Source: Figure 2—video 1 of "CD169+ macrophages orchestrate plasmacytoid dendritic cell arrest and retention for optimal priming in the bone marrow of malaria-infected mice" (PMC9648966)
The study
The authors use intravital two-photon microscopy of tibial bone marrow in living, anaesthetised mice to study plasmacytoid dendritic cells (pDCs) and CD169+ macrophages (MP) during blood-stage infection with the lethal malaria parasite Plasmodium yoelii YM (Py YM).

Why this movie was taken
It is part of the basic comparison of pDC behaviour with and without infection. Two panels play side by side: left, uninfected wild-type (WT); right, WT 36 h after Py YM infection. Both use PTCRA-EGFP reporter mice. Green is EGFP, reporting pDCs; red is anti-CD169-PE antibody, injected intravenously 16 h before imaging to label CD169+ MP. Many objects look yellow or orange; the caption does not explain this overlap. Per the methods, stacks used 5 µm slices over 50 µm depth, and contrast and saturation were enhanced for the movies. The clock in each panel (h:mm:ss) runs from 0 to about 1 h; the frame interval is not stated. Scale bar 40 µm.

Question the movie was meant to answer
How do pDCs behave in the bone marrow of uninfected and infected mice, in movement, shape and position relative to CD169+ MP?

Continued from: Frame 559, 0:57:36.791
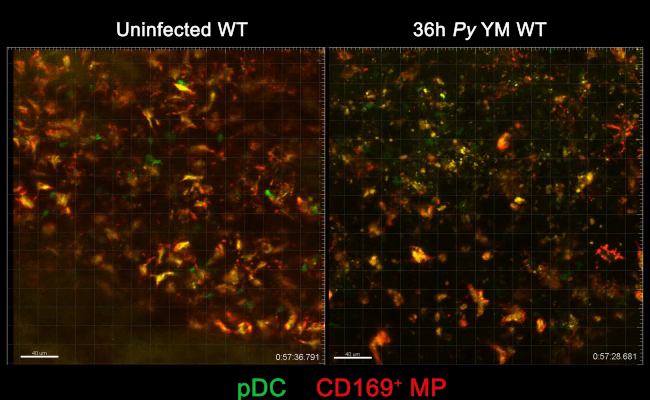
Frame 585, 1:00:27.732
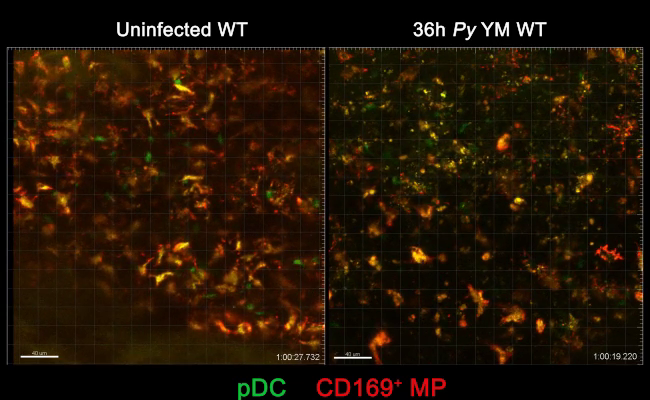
In the uninfected marrow, pDCs keep alternating between rest and crawling. The central pDC ends its move: its earlier bright part disappears within the first half minute or so and the forward lobe remains as one compact body, about 10 µm from where it lay before. The macrophages around it hold their outlines, so a cell that pushes a lobe forward and then draws in its rear is likely, though replacement by a neighbouring cell cannot be excluded. A pDC to the right of the lower cluster stays nearly still for about two minutes, then moves roughly 6 µm in the last minute, becoming bright and elongated along its path, which fits repolarisation before renewed crawling. The right-hand pDC dims and spreads beside its macrophage processes within a few micrometres, and the upper pDC still sits against the bright macrophage, now for about seven minutes.

In the infected marrow, EGFP-positive cells brighten or persist almost in place, and the spindle by the upper fragments ends the hour where it began. Over the hour, slower and more restricted movement with retained shape change is the best-supported reading, since some infected pDCs did crawl 20–35 µm. Confidence is limited by one field per condition and long uninfected pauses. Macrophage proximity alone proves neither contact nor arrest.

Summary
Bone-marrow pDCs are motile sentinels living among CD169+ macrophages whose cell bodies hardly move. In the uninfected mouse, pDCs alternated between amoeboid crawling and pausing, each on its own schedule. One left the lower macrophage cluster (about 5–11 min), covered about 30 µm, then crossed to another macrophage process by 14:34. Two followed one route 15 µm apart (24–29 min), and the second turned back by 31 min. Crawling bouts ran at roughly 4–10 µm/min. Many pDCs parked at 38–46 min; the central one stopped for about 20 min before moving off near 57 min. One lay along a macrophage flank from about 53 min to the end. Lengthening often preceded travel and rounding often accompanied stopping, probably reflecting actomyosin-driven repolarisation.

At 36 h of infection, most EGFP-positive cells stayed within several micrometres. A spindle-shaped one kept its place for the whole hour, and another held one site from about 21 to 49 min, while both changed shape or brightness. Others crawled, mostly at 2–5 µm/min: one entered at the edge, lay over a branched macrophage at about 12–16 min and probably left; one covered about 33 µm (15–27 min); one stretched out of a fragment group and travelled about 30 µm (29–41 min). Many brightness changes probably reflect depth rather than reporter regulation.

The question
The movie answers partly. Movement gives the best evidence: tracked EGFP-only cells moved faster than 4 µm/min for about 12% of the time in the uninfected marrow and about 2% in the infected one, and typical displacement was less than half as fast. Infection thus slows and parks pDCs in this field without stopping all of them. Some parked infected objects could be fragments, which would exaggerate the difference. Earlier work in the same model found that most pDCs arrest and cluster with CD169+ macrophages [PMC5085251]. Shape differs less: uninfected pDCs switch between spindle, lobed and round forms, and infected cells also remodel, some as long thin spindles. For position, pDCs lie beside macrophages and in sparser spaces in both mice; many infected ones lie among double-signal fragments. Long apposition occurs in the uninfected mouse too, and infection-induced clustering is not established here. One field per condition and long uninfected pauses prevent a firm conclusion.

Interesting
1. Infected pDCs in one patch behave differently: one spindle stays for the hour while its neighbour stretches to 20–25 µm and slowly leaves (29:07–38:37). They may differ in activation or adhesion. Sure of the difference, unsure of the cause. An interferon reporter, three-dimensional tracking and integrin blockade would test this.

2. Small double-signal fragments are about twice as numerous in the infected field throughout, although CD169-labelled area is similar in both. They could be macrophage debris, phagocytosed material or autofluorescent pigment; loss of marrow CD169+ macrophages by 24–36 h and more anti-CD169-labelled debris were reported before [PMC5085251]. Confident they are present, unsure that infection causes them here. Spectral imaging of EGFP-negative infected mice, haemozoin detection and more fields would help.

3. Some infected macrophages keep their place while their branches change outline, notably the large branched cell near the field edge (0:00, 16:06, 45:48, 1:00:19), which a pDC also visited. They may probe or sample their surroundings. Fairly sure of the change, less sure of its meaning because of depth. A membrane reporter with thinner optical slices would test it.

4. Two uninfected pDCs use the same path one after the other, and one returns along it (24–31 min). A vessel wall, matrix track or shared cue could guide them. Sure of the paths, unsure of the guide. Vessel and collagen labelling would tell.

